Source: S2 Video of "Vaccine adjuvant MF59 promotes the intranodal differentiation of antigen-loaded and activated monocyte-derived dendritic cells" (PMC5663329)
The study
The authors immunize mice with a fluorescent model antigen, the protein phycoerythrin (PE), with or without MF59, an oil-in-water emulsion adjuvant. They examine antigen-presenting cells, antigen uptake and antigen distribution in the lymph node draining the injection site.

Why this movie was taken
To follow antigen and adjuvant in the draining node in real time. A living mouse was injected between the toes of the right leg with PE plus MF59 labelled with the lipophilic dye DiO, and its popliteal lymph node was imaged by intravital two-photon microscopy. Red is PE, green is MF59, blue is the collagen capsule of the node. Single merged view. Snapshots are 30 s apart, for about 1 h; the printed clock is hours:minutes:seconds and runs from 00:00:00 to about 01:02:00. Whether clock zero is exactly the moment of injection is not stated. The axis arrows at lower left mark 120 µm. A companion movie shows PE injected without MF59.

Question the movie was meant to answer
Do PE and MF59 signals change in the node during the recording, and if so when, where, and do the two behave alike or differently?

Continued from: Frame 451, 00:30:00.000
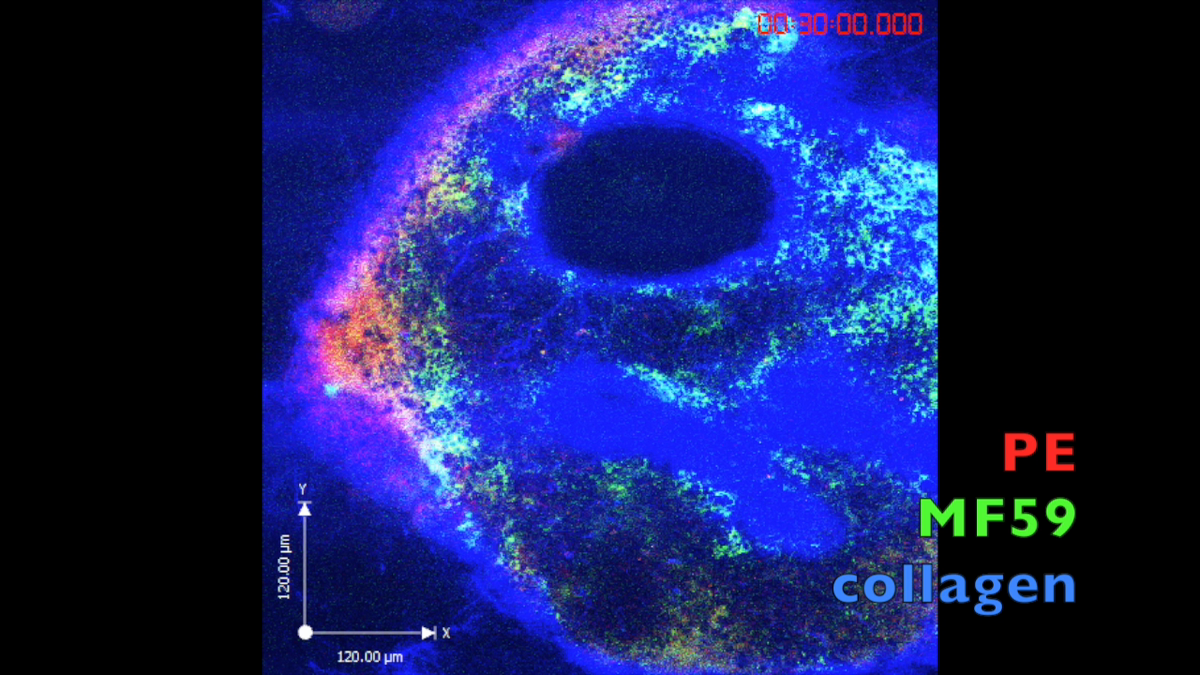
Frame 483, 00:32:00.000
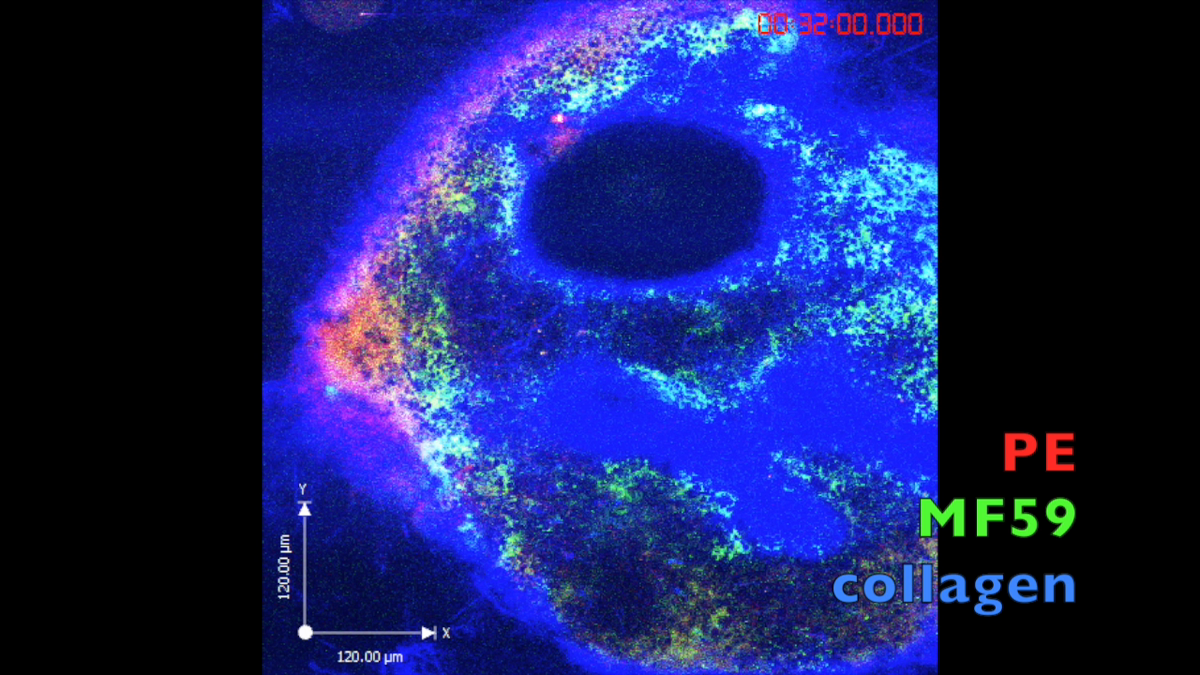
The node is holding both tracers in place, with no clear new delivery or clearance in these two minutes. The section stays nearly steady, making this a fairer test than the earlier swings. The MF59 arc beside the central collagen, the net behind the pointed corner and the far-side network keep much the same pattern, still around unlabelled cell-sized gaps. Droplets drifting freely in lymph would probably rearrange, so this favours MF59 bound to or taken up by sessile cells, probably macrophages, although the movie carries no macrophage marker.

PE likewise stays at the corner and along the capsule without moving inward.

By 32 minutes the cavity wall shifts slightly toward the corner, and MF59 beside it condenses into a denser strip. Tissue displacement or a small depth change explains this better than local arrival. The overloaded spot reappears at its former site beside the persistent PE-channel patch, supporting a fixed object rather than new antigen uptake.

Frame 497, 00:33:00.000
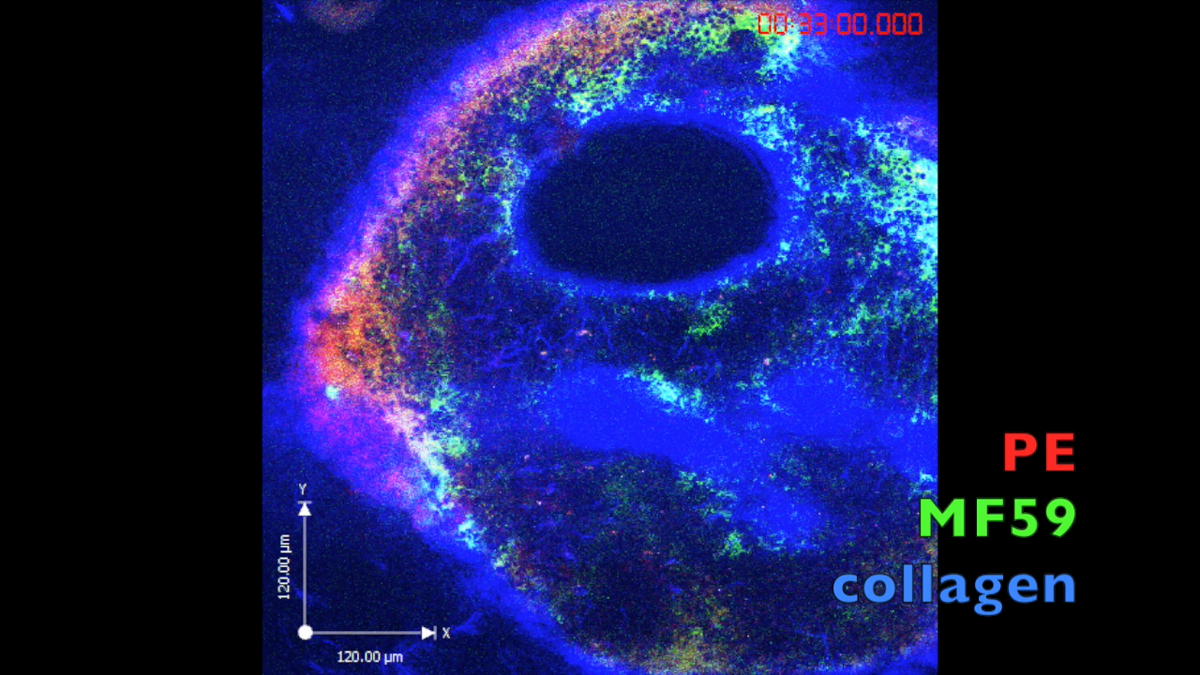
The node has probably not lost its MF59. The section has jumped again, repeating the reversal at 24 minutes, and now cuts tissue that holds less adjuvant. The inner collagen masses shrink, fine strands reappear in the cortex, and the cavity widens to about 225 µm as its wall thins. Over the same minute the MF59 arc beside the central collagen breaks up, and the far-side network thins most next to that collagen. Real clearance should not move the collagen with it.

The strands match those at 24 minutes well. Against that section MF59 has gained a little behind the pointed corner and along the capsule, but the far-side network has not, so net trapping is probably slowing. MF59 still forms a sharp honeycomb around lymphocyte-sized gaps toward the far edge.

PE shows more broadly along the capsule flanking the cavity. Part of this is the different cut, but the band is also somewhat stronger than at 24 minutes, so a modest real gain beneath the capsule is possible. Similar small gaps pit this PE, so much of it probably lies between cells, not inside them. The interior gains no clear PE. The overloaded spot vanishes and its neighbouring patch dims, as expected for fixed objects leaving the section.

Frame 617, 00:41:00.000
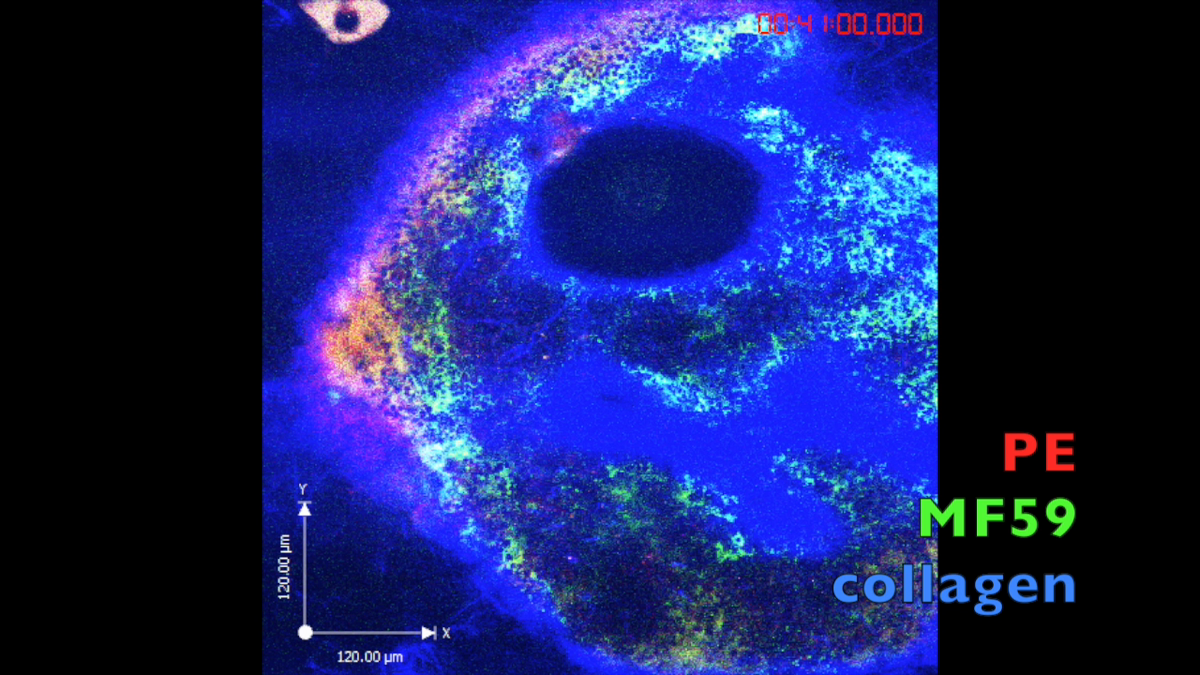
The node keeps its MF59 near collagen and may still be adding some, but this is another slow rise that follows the anatomy, so delivery cannot be separated from a drifting section. MF59 beyond the cavity thickens mainly after 37 minutes, just when the collagen masses begin to broaden faster. A hollow body outside the capsule, about 80 µm wide, sharpens from a faint smear over the same minutes. It shines in all channels, so it is probably an autofluorescent vessel wall or hair, and it shows that the imaged plane is changing.

Between 39 and 41 minutes the cavity narrows from about 220 to 200 µm and the MF59 arc beside the inner collagen rejoins, while the small cluster below the cavity fades. Unlabelled cell-sized gaps persist.

PE stays at the corner, thins along the capsule flanking the cavity and does not spread inward. The PE-channel patch on the cavity wall brightens again, as a fixed object returning to the section would.

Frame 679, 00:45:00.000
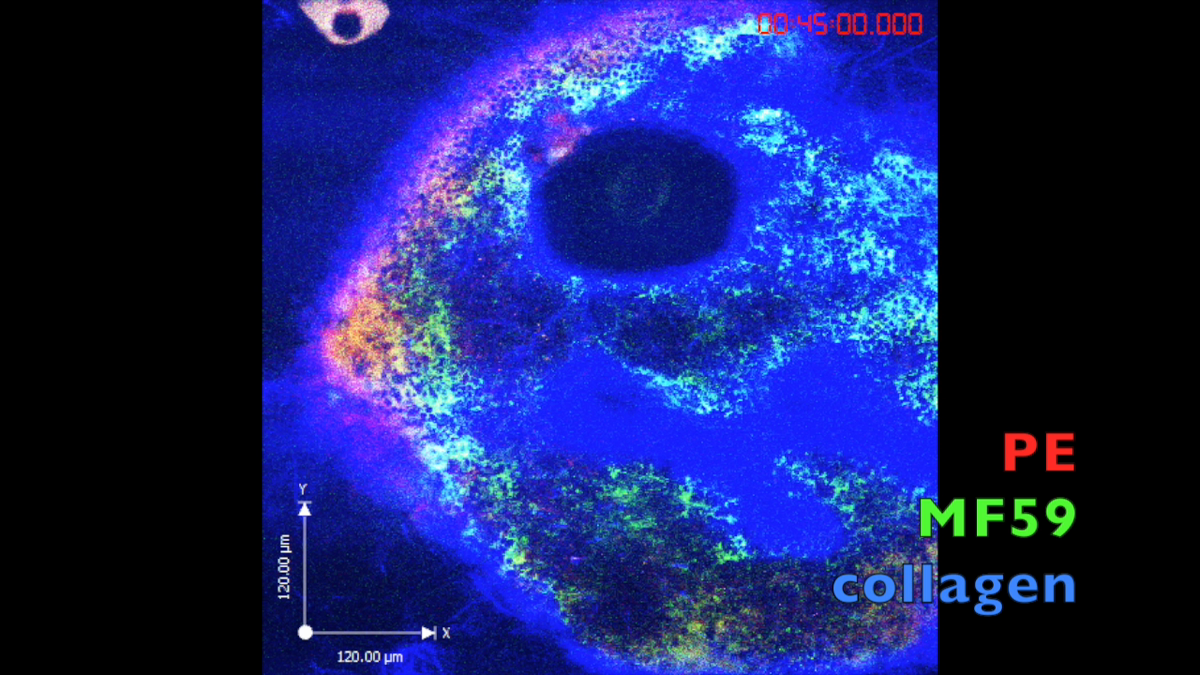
The node mostly keeps its MF59 in place, with only a small possible gain and no clear clearance. MF59 along the far side of the cavity and beneath the capsule becomes slightly denser, and the unlabelled gaps under the capsule sharpen to roughly 5-8 µm, about the size of lymphocytes. Droplets thus probably lie between these cells or on macrophage processes. The section still drifts: the cavity narrows gradually from about 200 to 175 µm, mainly because its far wall moves inward and MF59 beside that wall shifts with it. This again prevents reading the gain as new delivery.

A faint ring becomes clearer inside the cavity, so my description of it as signal-free needs correcting. It may be out-of-focus material or scattered light, and is too weak to identify as captured tracer.

PE stays concentrated at the corner and along the capsule, with no inward spread. The PE-channel patch on the cavity wall brightens around a whitish core, so autofluorescence remains likelier than antigen uptake.

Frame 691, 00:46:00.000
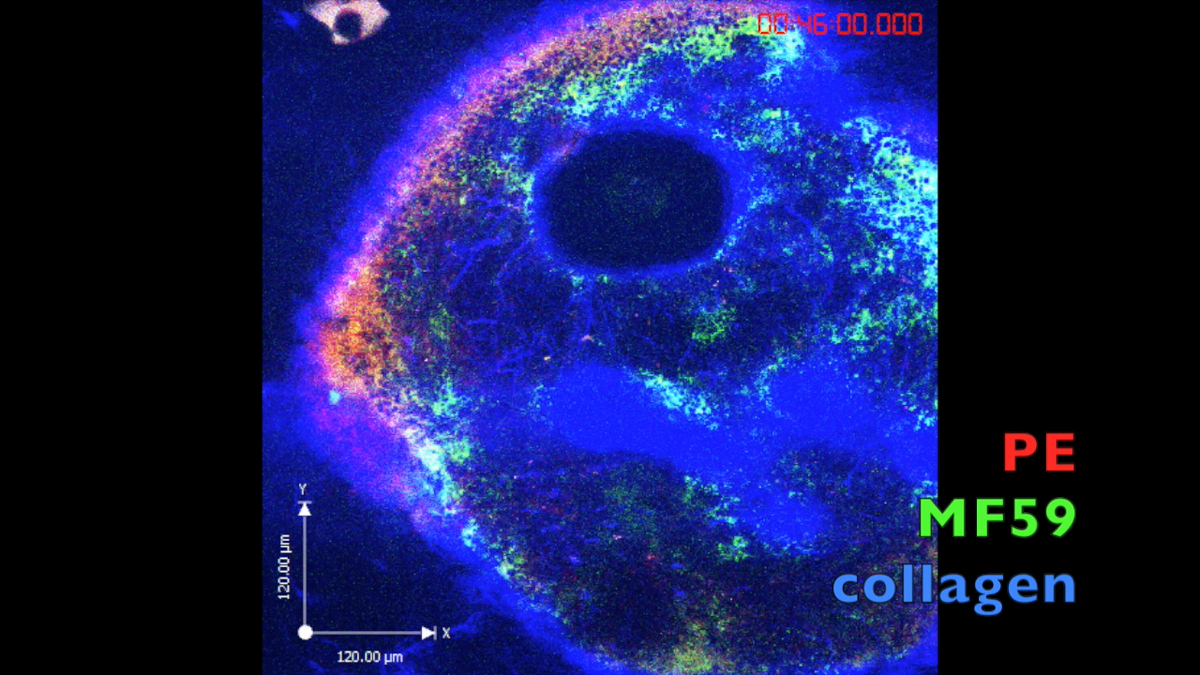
The node has probably not cleared its MF59. As at 12, 17, 24 and 33 minutes, a slow rise ends in an abrupt jump of the section, probably a refocus. Within this minute the inner collagen masses shrink, fine strands reappear throughout the cortex, and MF59 withdraws from the cavity's far wall and the central collagen.

The small MF59 cluster below the cavity does the opposite, brightening again near its former site among the strands. Bulk clearance would not restore it, whereas a sessile store coming back into the section would; trapping by resident macrophages or their processes is a likely cause. Against the section at 33 minutes, MF59 is slightly stronger behind the pointed corner and beside the inner collagen, so little has been added in 13 minutes and none clearly lost.

PE now parts from MF59 at the corner, where its bright area is about 15% smaller than at 33 minutes while MF59 is not. Washout onward with lymph would fit a protein held loosely in the sinus, though bleaching or a slightly different cut could contribute. Along the capsule flanking the cavity PE keeps its strength as a pitted band, and the interior gains no clear PE. The cavity-wall patch nearly vanishes with the shift, which argues against it being a lasting antigen deposit.

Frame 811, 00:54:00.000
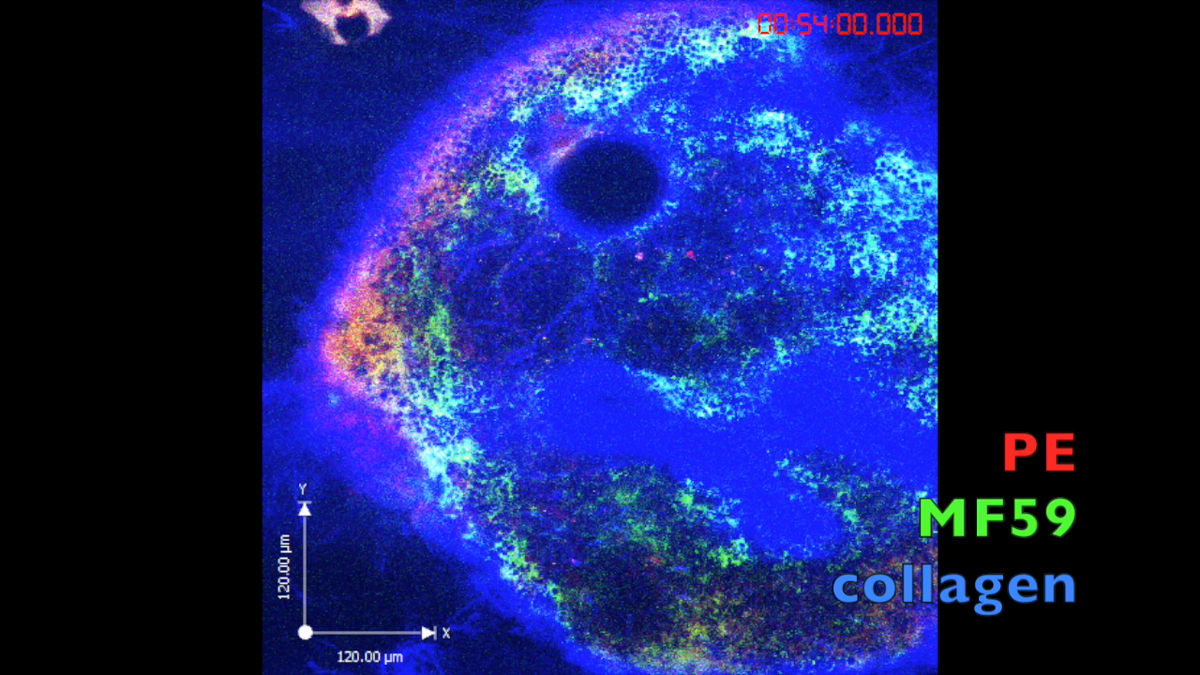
The node shows more MF59 at several sites, but the section is drifting again, so new delivery remains uncertain. MF59 thickens behind the pointed corner, beside the inner collagen and toward the far edge, still around unlabelled cell-sized gaps, while the cluster below the cavity fades by 54 minutes.

The cavity shrinks from about 165 to 95 µm, fastest after 51 minutes, as its far and lower walls move inward while the wall nearest the capsule stays put. A slanted pocket cut at changing depth would do this, although real tissue displacement is possible. The newly exposed tissue holds little MF59.

Two PE-channel bodies, roughly 8 µm across, appear there by 49-51 minutes and stay put. They could be antigen-bearing cells, but the whitish one is probably autofluorescent.

PE persists at the corner, somewhat reduced, and weakens along the capsule flanking the cavity. Diffuse PE strengthens slightly beyond the central collagen, near the opposite capsule, perhaps only because of the changed section.

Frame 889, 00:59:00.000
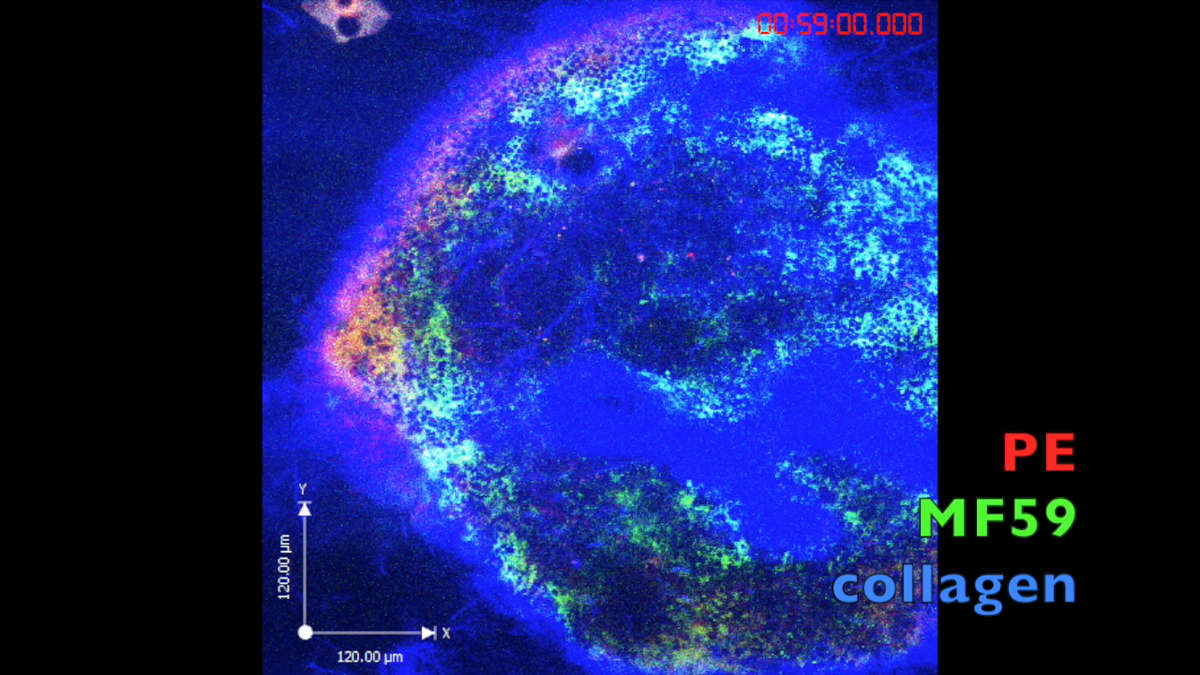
The node is holding both tracers in place, with no clear delivery or clearance over these five minutes. The MF59 arc beside the central collagen, the net behind the pointed corner and the far-side honeycomb around unlabelled, lymphocyte-sized gaps barely change, consistent with sessile retention.

The cavity, by contrast, closes from about 95 to 30 µm, toward its wall nearest the capsule. The collagen masses stay much the same, so a uniform depth change is not enough; the section may be reaching the pocket's tapered tip, or the pocket may truly be emptying or relaxing. The two nearby PE-channel bodies keep their positions, so tissue is not being dragged sideways; it probably enters the section vertically. A thin MF59 strip follows the retreating wall before fading, as if lining the pocket, while the tissue left behind gains little MF59.

PE remains at the corner and capsule. Its cavity-wall patch persists without spreading, so this closure gives no sign of antigen moving inward.

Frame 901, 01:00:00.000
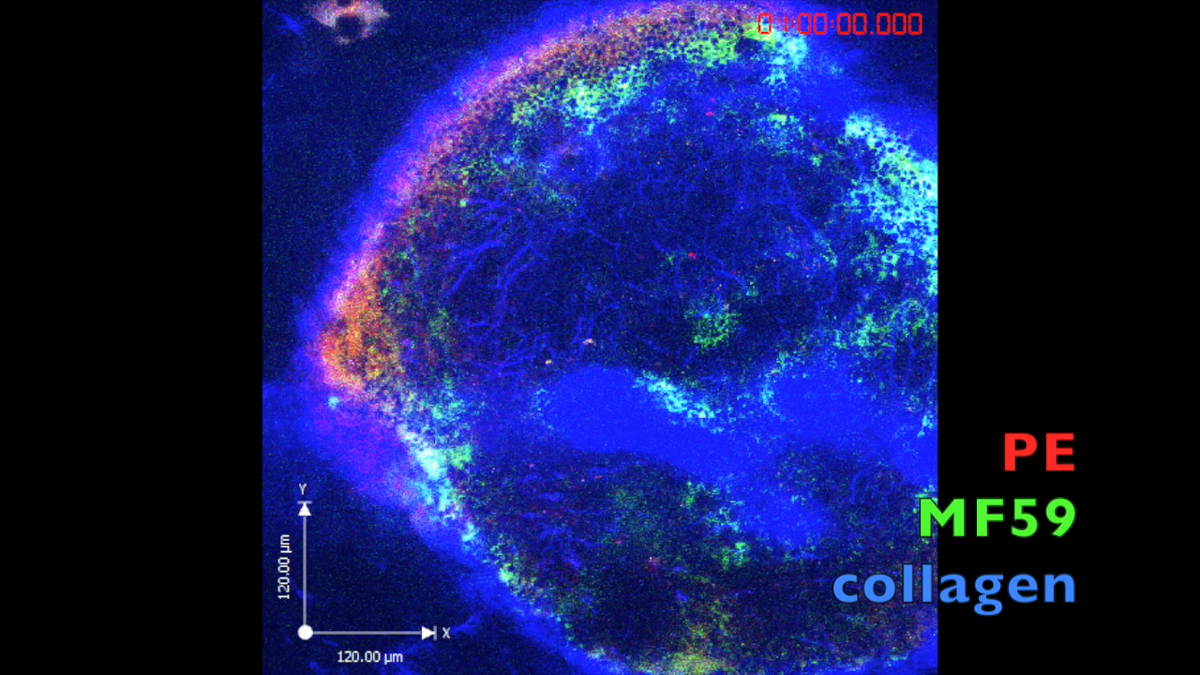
The node has probably not cleared its MF59. As at 24, 33 and 46 minutes, the section has jumped, likely a refocus: within this minute the collagen masses shrink, fine strands return throughout the cortex, and MF59 thins behind the pointed corner and beside the central collagen. The lacy cluster among those strands sharpens again, about 45 µm wide, and the far-edge honeycomb stays sharp around lymphocyte-sized gaps. Against 46 minutes, MF59 in these places is almost unchanged, so trapping has levelled off and the store is being held, probably by macrophages.

The cavity does not reopen with the refocus. It was about 225 µm wide after the 33-minute jump and 165 µm after that at 46, but now only a faint collagen ring marks its edge nearest the capsule, and the rest of its former site is strand-bearing tissue. That favours a pocket that really shrank or was displaced over my tapered-tip explanation, unless this refocus reached a different depth.

PE again forms a pitted band beneath the capsule, without clear inward spread, but at the corner its bright area is about a fifth smaller than at 46 minutes while MF59 there persists. PE may be draining onward, although bleaching cannot be excluded. The redder PE-channel body holds its place, while the whitish one disappears.

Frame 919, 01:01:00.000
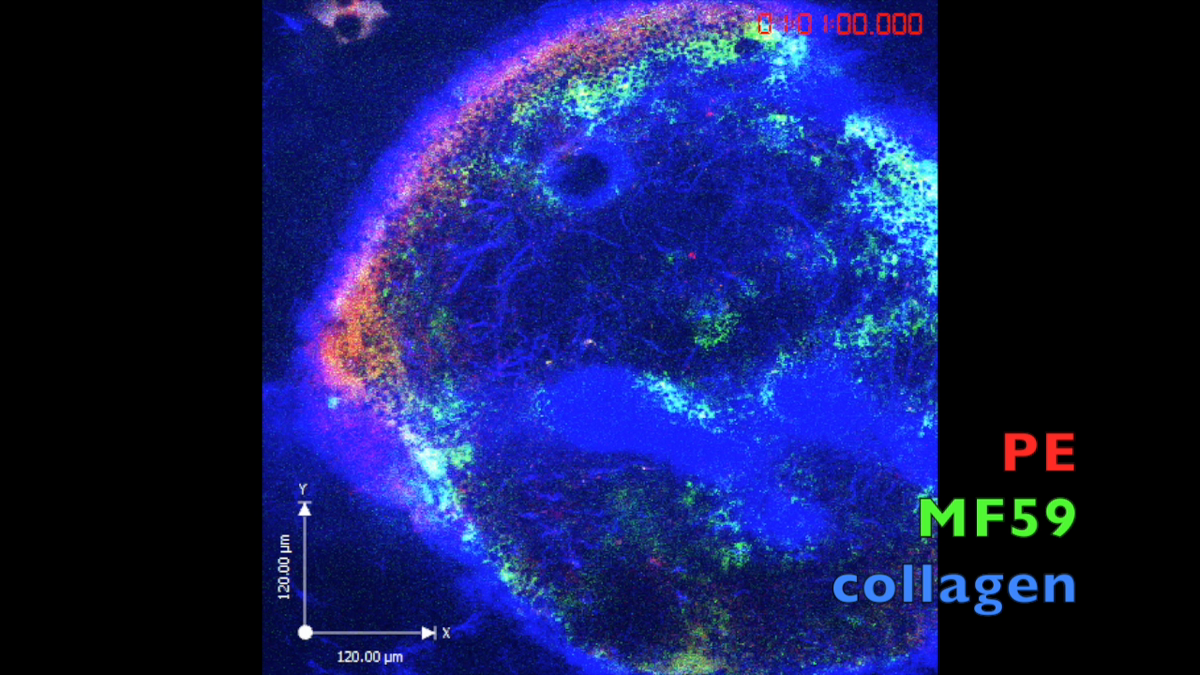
The node is holding both tracers where they were, with no clear delivery, clearance or inward spread of antigen. The honeycomb of MF59 toward the far edge, the lacy cluster among the strands and the pitted PE band beneath the capsule all stay in register with the collagen, as sessile retention predicts.

Only the pocket changes. The faint collagen ring near the capsule opens into a hole about 45 µm wide with a thick collagen wall, so the pocket's remnant was just below or at the edge of this section. Strands nearby barely move, so a large refocus is unlikely; the tip of a capsular dent probably pushes slightly deeper, or a very small depth change grazes its shallow floor. The pocket looked like this at one minute, before it widened. A thin MF59 fringe outlines the node side of the ring, which fits a subcapsular sinus following an indented capsule, and suggests displaced adjuvant-bearing tissue, not new uptake.

